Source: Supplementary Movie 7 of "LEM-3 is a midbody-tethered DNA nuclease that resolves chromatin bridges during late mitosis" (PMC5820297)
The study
The authors film dividing C. elegans embryos and test what the DNA nuclease LEM-3 does when DNA links between separating chromosomes may remain. They use mutants and RNAi feeding to disturb DNA replication, chromosome structure or the division machinery.

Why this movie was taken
It combines two treatments in one embryo: partial (low-dose) RNAi of mcm-7, a subunit of the replicative helicase, and RNAi of cyk-4, a central spindle component. Embryos given either treatment alone serve as comparison, but are not in this file. Left panel, labelled GFP::LEM-3: the tagged nuclease. Right panel, labelled mCherry::H2B: histone, marking chromatin. Both are shown in greyscale and are two channels of the same embryo. Spinning-disk confocal microscopy; the methods state one image every 10 s, but no clock or scale bar is visible in the frames supplied, and the playback interval and exact start point are not stated.

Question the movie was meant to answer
How does the chromatin behave during division when mild replication impairment is combined with loss of a central spindle component, and where, if anywhere, is LEM-3 signal seen?

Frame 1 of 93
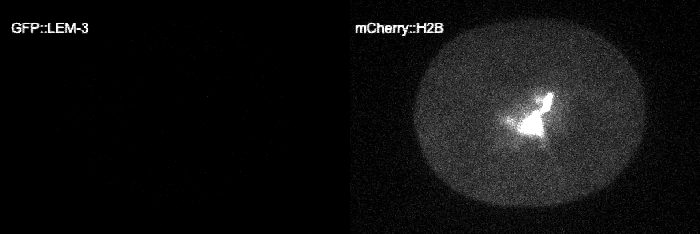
The system is an early C. elegans embryo, apparently a single large cell, whose genome must be fully copied and then pulled apart cleanly. MCM-7 is part of the helicase that unwinds DNA at replication forks, so partial depletion probably leaves unreplicated stretches that tie sister chromatids together. CYK-4, with its partner kinesin ZEN-4, normally bundles microtubules between separating chromosomes into the central spindle, which supports completion of cytokinesis and matures into the midbody. Other work places LEM-3 at the midbody, where it can act on DNA links that persist late in division. The double treatment therefore asks what linked chromatin does, and where LEM-3 goes, when that structure is compromised.

At this moment the chromatin is already compacted near the cell centre, and H2B marks one connected, irregular mass: a broad body joined to a narrower arm, with fainter chromatin beside it, probably partly out of focus. No tidy metaphase plate or pair of separated sets is visible, so this could be mitotic chromosomes before alignment or a segregation already going wrong; one frame cannot decide. Unincorporated histone fills a cytoplasm with no furrow or partition. GFP::LEM-3 shows no discernible focus, as expected if no midbody has formed.

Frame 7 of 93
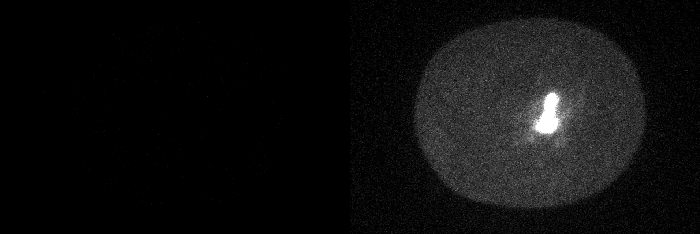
The chromosomes are being gathered into a metaphase-like plate, which favours the first of the two readings left open earlier: mitotic chromosomes before alignment rather than a failed segregation. The H2B-marked fainter side mass is drawn in first. The broad body then keeps changing shape, pushing out short projections, while the narrower arm stays compact; together they settle into a bar across the embryo's long axis, still thicker at the broad end. Spindle microtubules, unlabelled here, are probably capturing kinetochores and shifting chromosomes back and forth until sister pairs are pulled evenly from both poles. A tilting plate or chromatin moving through focus could add to the effect.

Partial MCM-7 loss has therefore not prevented congression. Whether every chromosome is fully condensed is hidden by saturation; in the study's embryo with mcm-7 RNAi alone, one of the two parental chromosome sets is visibly less condensed than the other before anaphase. The compact arm and the restless broad body here could be such a pair, but this is a guess. Any sister links would be tested only when sisters separate, and CYK-4 loss would likewise be expected to matter after anaphase begins. No furrow or discernible GFP::LEM-3 focus has appeared.

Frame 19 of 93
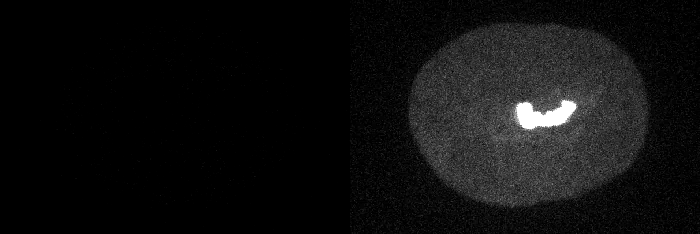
The embryo has entered anaphase, but its sister chromatids are not coming apart cleanly. The H2B-marked plate first splits at one end, opening into a V. The two sets then move apart, quickly at first and more slowly later, and end up roughly along the embryo's long axis. At the other end, the thicker part of the plate never parts and is drawn out into a broad bridge, leaving the chromatin as a U. Spindle forces are therefore clearly pulling, while something holds the sisters together.

Unreplicated DNA left by partial MCM-7 loss is the likeliest tether: the study's embryo with mcm-7 RNAi alone also opens at one end with chromatin still joining the other, although its link looks fainter. There the joined end is where the less condensed parental set lies, so one parental genome may carry most of the links here too. Lagging or tangled chromosomes could contribute, and saturation hides how many strands the bridge contains. CYK-4 loss is a less obvious cause, since centralspindlin acts mainly on the midzone between the separating sets.

The cortex is only slightly uneven, with no definite furrow, and GFP::LEM-3 shows no focus on the bridge. This is early, about 80 s after anaphase onset if frames are 10 s apart; with mcm-7 RNAi alone a distinct LEM-3 focus appears only about four minutes into anaphase, so its absence now says little.

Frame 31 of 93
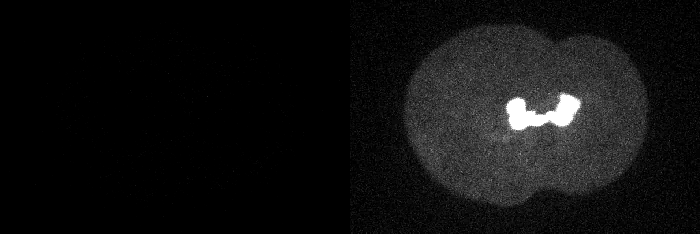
The embryo has begun cytokinesis while its sister chromatid sets are still joined. The cortex indents on both sides and the furrow deepens steadily, narrowing the cell by about a fifth, in line with the bridge and off-centre, as in the unequal division of a zygote. The smaller side is probably posterior. The actomyosin ring is evidently responding to spindle position and the cell cycle rather than waiting for the chromatin to clear. CYK-4 promotes RhoA activation, but the early C. elegans embryo also has a parallel NOP-1 pathway (PMC5627578), so this furrow may use that route, residual CYK-4, or both.

The H2B-marked sets creep further apart. The bridge thins by about a third early in the interval, then holds that width without breaking. The sets lie about a fifth of the embryo's length apart, close to the spacing in the study's untreated embryo about 200 s after anaphase onset, so the link has not visibly held them closer than normal. Losing the central spindle crosslinker SPD-1 makes poles and chromosomes separate faster (PMC12621997), so a tether could be cancelling such a speed-up here, but an embryo with CYK-4 loss alone is needed to show it.

GFP::LEM-3 still shows no convincing focus at the bridge or furrow. The furrow is too shallow for a midbody, so the nuclease's absence is not yet informative.

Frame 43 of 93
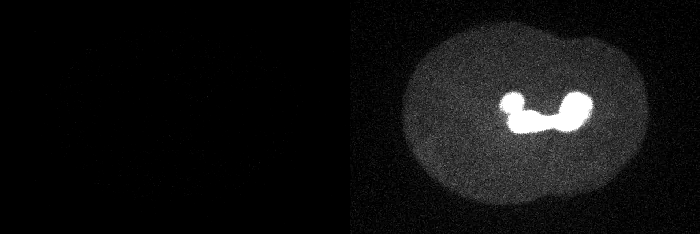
The embryo is abandoning cytokinesis while its chromatin exits mitosis still joined. The furrow holds briefly, then relaxes on both sides until only shallow dents remain, leaving one continuous cytoplasm. Partial ingression followed by regression is the known result of losing centralspindlin, which supports RhoA-driven contraction and anchors the ring to the midzone. The furrow gives way well short of the bridge, so physical blockage by chromatin is an unlikely cause.

Meanwhile, the H2B-marked masses swell and round up, the presumed posterior one most, while the other stays lobed. This suggests decondensation and nuclear reassembly, although the envelope is unlabelled and saturation may exaggerate the size. The bridge broadens too, probably as its chromatin decondenses and pulling force falls. Mitotic exit is thus proceeding without the link being resolved.

GFP::LEM-3 still shows no focus. With the furrow regressing, this division is unlikely to build a midbody where LEM-3 could gather, which fits recruitment needing that structure rather than bridged DNA alone.

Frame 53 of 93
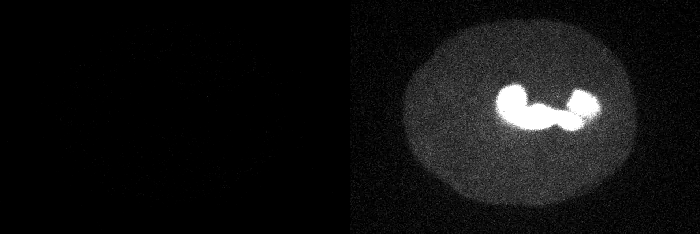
The embryo has completed its retreat from cytokinesis and is re-forming its nuclei in a single shared cytoplasm, with the sister chromatin still linked. The last furrow dents smooth out early in this interval and the cell rounds up, so the contractile ring has evidently lost its hold on the cortex, as expected without enough centralspindlin.

The H2B-marked chromatin keeps expanding without resolving. The presumed anterior lobe swells and blends into a thicker bridge, while the posterior mass becomes angular and then notched into two lobes. Its edge near the bridge drops below saturation, consistent with histone being diluted as chromatin decondenses, though movement out of focus could do the same. Nuclear envelope is probably assembling around this uneven, tethered chromatin, which would give lobed nuclei rather than two smooth spheres; the envelope itself is unlabelled.

GFP::LEM-3 remains without a focus, so the persistent bridge still attracts no visible nuclease.

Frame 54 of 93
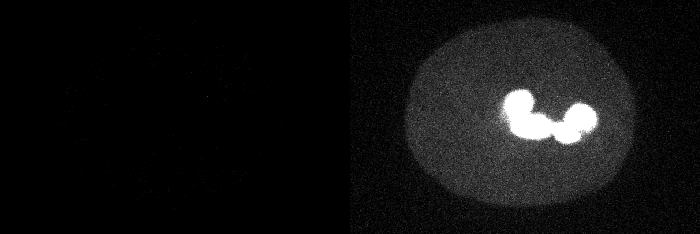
The embryo's chain of linked nuclear lobes bends and turns while staying joined. In this single step the chain's span along the embryo shortens by about a tenth and its span across the embryo widens, yet the H2B-marked area hardly changes, so the chromatin has shifted its pose more than it has condensed or swollen. The presumed posterior mass, angular a moment ago, now looks nearly round; the bridge looks gathered into a plump lobe beside the anterior one, with a clearer waist toward the posterior chromatin but no visible break.

So abrupt a change is better explained by the chain tilting through the focal plane, or by a gap in recording, than by nuclei rounding up in one frame. Cytoplasmic flow, microtubule motors or recoil of the stretched tether as spindle force falls could turn it. The lobed outline still fits nuclear envelope assembling around separate stretches of tethered chromatin, but the envelope is unlabelled and saturation may hide boundaries between touching lobes.

The cortex becomes slightly smoother, consistent with the furrow having been abandoned. GFP::LEM-3 still forms no discernible focus at the waist or elsewhere on the chromatin.

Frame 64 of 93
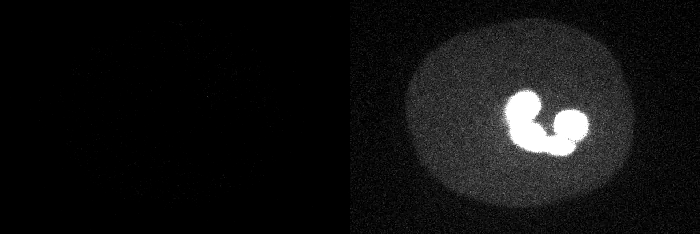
The embryo is keeping its incompletely separated genome as a chain of joined lobes while it reassembles nuclei, and the ends of the chain are folding toward each other. The presumed posterior lobe moves inward, unevenly, and rounds up, closing the H2B-marked U. With no partition between them, astral microtubules and motors are probably drawing the nuclear regions together in the shared cytoplasm. Tether recoil or cytoplasmic flow could contribute.

A thin, dim seam develops at the existing notch between the posterior sphere and the adjoining bridge lobe. It is clearest around frames 55–61, then partly fills by frame 64. Twice, at frames 55 and 58, the anterior lobe also pinches to a narrow neck where it meets the bridge, then broadens again. These outlines reverse within a frame or two, so the chain is probably rocking through the focal plane; nothing here shows a lasting cut. The seam remains much brighter than the cytoplasm. It may mark separately enveloped chromatin, but saturation and a single focal plane cannot show whether DNA crosses it.

The cortex stays smooth, with no new furrow. GFP::LEM-3 forms no focus that follows the chromatin, so continued linkage through mitotic exit still recruits no visible nuclease.

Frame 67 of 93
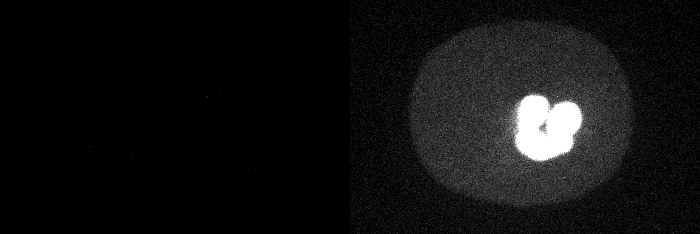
The embryo is gathering its still-linked nuclear lobes into one tight cluster, with no sign of separating them. Both arms of the H2B-marked U move inward until the presumed anterior lobe and the posterior sphere meet at their free ends, enclosing only a small pocket of cytoplasm. Meanwhile the bridge shortens and thickens into a rounded base. With no partition in the way, dynein and centrosomal microtubules could be drawing the nuclear regions together, much as they bring pronuclei together; recoil of the chromatin tether or cytoplasmic flow could add to this, and rotation of the chain would also shorten it in this plane.

The dim seam beside the posterior sphere largely fills in, so it is weak evidence for separately enveloped chromatin. Contact does not show that the lobes have fused, because saturation would hide intervening envelopes.

GFP::LEM-3 still gathers nowhere on the moving chromatin, and the cortex makes no new furrow.

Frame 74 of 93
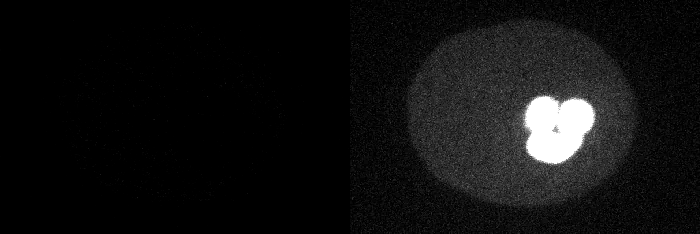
The embryo is packing its unresolved chromatin into a compact three-lobed cluster, with further rounding but no separation. The H2B-marked bridge gradually loses its shoulder beside the posterior sphere and becomes a smooth oval lobe, while its notch with the presumed anterior lobe deepens slightly. Tension in the re-forming nuclear envelope, together with nuclear import, probably rounds each lobe. The notches may mark partly separate nuclear compartments, but saturation hides any envelope or DNA between them.

The cluster also drifts slowly toward the presumed posterior and turns slightly, so the two upper lobes come level. This weakens my earlier suggestion that the nuclear regions were being centred in the cytoplasm: microtubule motors may hold them together, but the group as a whole moves farther off-centre. Unequal cortical pulling or cytoplasmic flow could cause that.

The cell attempts no new furrow, and GFP::LEM-3 still forms no focus on the cluster.

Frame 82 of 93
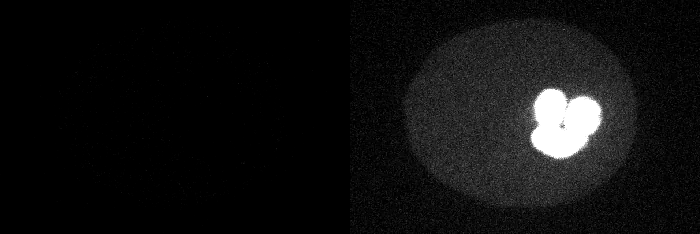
The embryo is holding its unresolved genome as the same three-lobed nuclear cluster in one undivided cytoplasm, with no sign of resolution. A dim seam returns between the posterior sphere and the bridge lobe, at about the same site as earlier, then fills in again. This recurrence slightly strengthens the idea of a real boundary there, perhaps separately enveloped chromatin, but not of a cut.

As the seam closes, the H2B-marked presumed anterior lobe abruptly narrows while the bridge lobe broadens. So quick an exchange is better explained by the cluster tilting through the focal plane than by chromatin flowing between lobes. The cluster also edges a little closer to the presumed posterior cortex, continuing its off-centre drift.

No lobe recondenses, so a new mitosis is not evident; saturation would hide early condensation. The cortex rounds slightly without furrowing. GFP::LEM-3 shows one bright speck at frame 76, in the cytoplasm a short way off the cluster, for about a frame; it touches neither the seam nor the lobes and so is not recruitment to the bridge.

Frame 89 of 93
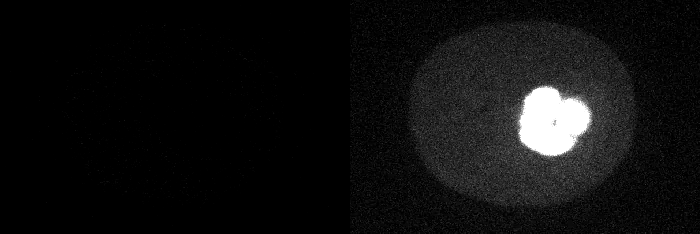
The embryo is keeping its unresolved chromatin in one nuclear cluster of much the same size, which is now moving back toward the cell centre. This reverses the earlier posterior drift. Microtubule motors could again be centring the nuclear regions, though cytoplasmic flow is also possible.

The dim seam between the H2B-marked posterior sphere and the bridge lobe opens a third time, at frames 87–88, then closes. Its return at one site favours separate nuclear compartments pressed together there, but not a cut. Late in the interval the presumed anterior and bridge lobes quickly lose the outer notch between them. Because the posterior sphere's edge softens at about the same time, tilting through focus is likelier than nuclear fusion, and saturation hides any envelope.

No recondensation or new furrow is evident. GFP::LEM-3 shows a small moving speck in the posterior-side cytoplasm from frame 84, the brightest spot in that channel so far, which dims as it moves and is last seen at frame 88. It stays clear of the chromatin, at about a twentieth to a tenth of the embryo's length, so it is not recruitment to the seam or bridge; a cytoplasmic granule is one guess.

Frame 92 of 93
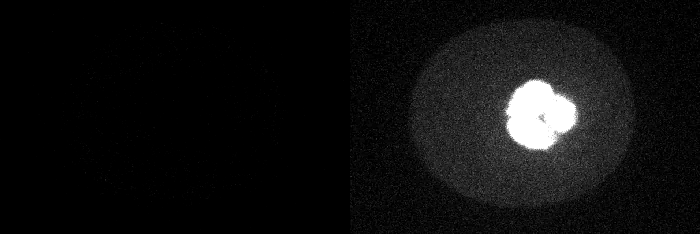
The embryo still holds its genome in one three-lobed nuclear cluster inside an undivided cell. The cluster keeps moving steadily toward the cell centre, which fits microtubule motors re-centring it, though cytoplasmic flow remains possible.

The H2B-marked presumed anterior and bridge lobes regain a small outer notch, supporting the earlier view that its loss was tilting through focus rather than nuclear fusion. The seam between the posterior sphere and bridge lobe reopens from the outer edge toward the central pocket, then partly fills. Separate nuclear compartments pressed together would explain this repeated boundary, but saturation still hides whether DNA crosses it.

No furrow or recondensation appears. GFP::LEM-3 forms no focus on the cluster, and a cytoplasmic speck shows again at frame 91, clear of the chromatin. Pooled over many frames, the GFP signal is a very weak haze through the cytoplasm that is lower over the chromatin, so the tagged protein is probably present but not gathered there. In the study's embryo with mcm-7 RNAi alone, a LEM-3 focus sits on the bridge at the midbody for several minutes, while the embryo combining mcm-7 and zen-4 RNAi shows no lasting focus on its bridge. This fits LEM-3 needing a midbody, although the very dark display here could hide weak recruitment.

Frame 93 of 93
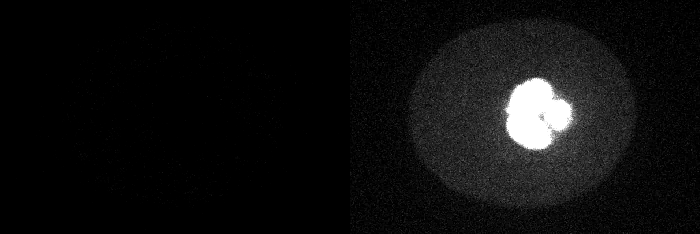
The embryo still holds its chromatin as one three-lobed cluster, but the H2B-marked posterior sphere suddenly looks smaller and more distinct. Its outer side draws back and its edge softens, the notch with the presumed anterior lobe deepens, and the seam with the bridge lobe becomes clearer from the outer edge to the central pocket. The far side of the cluster hardly moves, so this is not further centring of the whole group. A re-forming nucleus would not be expected to lose so much size in one frame. The sphere is probably rolling or shifting partly out of the focal plane, which fits separate lobes pressed together better than a fused nucleus.

The sphere still meets the anterior lobe, and saturation hides any DNA strand across the seam, so this is not evidence that the original link has been cut. The cell makes no furrow, and GFP::LEM-3 gathers nowhere on the exposed boundary.

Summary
MCM-7 helps copy DNA, so its partial loss can leave sister chromatids tethered. CYK-4 helps build the central spindle, which stabilises the furrow and matures into the midbody, where other work places LEM-3 (PMC11975286). In this embryo, chromosomes gathered into a plate by frame 7. Anaphase began at about frame 11, and by frame 19 it had pulled the H2B-marked sisters into a U, joined by a thick bridge. A furrow had narrowed the cell by about a fifth by frame 31, with the bridge thinned but unbroken. By frame 43 the furrow was regressing and the chromatin was swelling as in mitotic exit; by frame 53 the cytoplasm was undivided. The linked lobes then rocked and folded together (54–67) and remained a three-lobed cluster that drifted toward the presumed posterior, then back toward the centre (67–93). At 10 s per image, if every image is shown, this spans about 15 minutes. The cell thus exited mitosis without visibly resolving the link or gathering LEM-3 on it.

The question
The movie answers partly. Chromatin aligns, then separates incompletely, leaving a broad bridge (frames 19–31) that persists through furrow regression and is folded into a lobed cluster (43–93). Saturation prevents judging whether DNA still crosses the late seam. GFP::LEM-3 is only a very weak cytoplasmic haze, lower over the chromatin, with no focus on the bridge, furrow or cluster; small specks at frame 76 and between frames 84 and 91 lie in the cytoplasm, off the chromatin. In the study's embryo with mcm-7 RNAi alone (YFP tag), a LEM-3 focus is distinct on the bridge about four minutes after anaphase onset and lasts for minutes. The embryo with mcm-7 and zen-4 RNAi, like this one, has a bridge, a regressing furrow and no lasting LEM-3 focus on its bridge. Together these fit LEM-3 recruitment needing centralspindlin and a midbody. However, this channel is displayed so dark that weak recruitment cannot be excluded, and the tags differ. An embryo with the GFP tag and mcm-7 RNAi alone, at matched settings, would settle this; cyk-4 RNAi alone is also needed.

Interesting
First, the plate opened at one end while the other stayed joined (frames 11–19). The embryos with mcm-7 RNAi alone and with mcm-7 plus zen-4 RNAi also open one-sidedly. In both, one parental chromosome set condenses later than the other, and it lies at the end that stays joined. One parental genome may therefore be less completely replicated and hold most of the links. Confidence is moderate in the asymmetry, low in this cause, because saturation hides condensation here and three embryos are few. Labelling maternal and paternal chromosomes differently, with a replication marker, would test it.

Second, the furrow formed off-centre and relaxed well short of the bridge (31–53). In other work cyk-4 mutant furrows ingress partially and regress, with a NOP-1 pathway able to start them (PMC5627578). Contraction that cannot be sustained without CYK-4 is therefore likelier than chromatin blocking it. The regression is clear; the cause is probable. Imaging myosin, RhoA activity and microtubules in single and double depletions would test it.

Third, the lobes stayed clustered while a seam recurred at one site (clearest at 55–61, 77–79, 87–88 and 90–93), suggesting separate nuclear compartments, perhaps held together by DNA or microtubule motors. Confidence is low to moderate, because tilting could explain the changes. Envelope and import markers in three dimensions would reveal compartments; cutting the junction with a laser or acutely inhibiting dynein would test what holds them together.

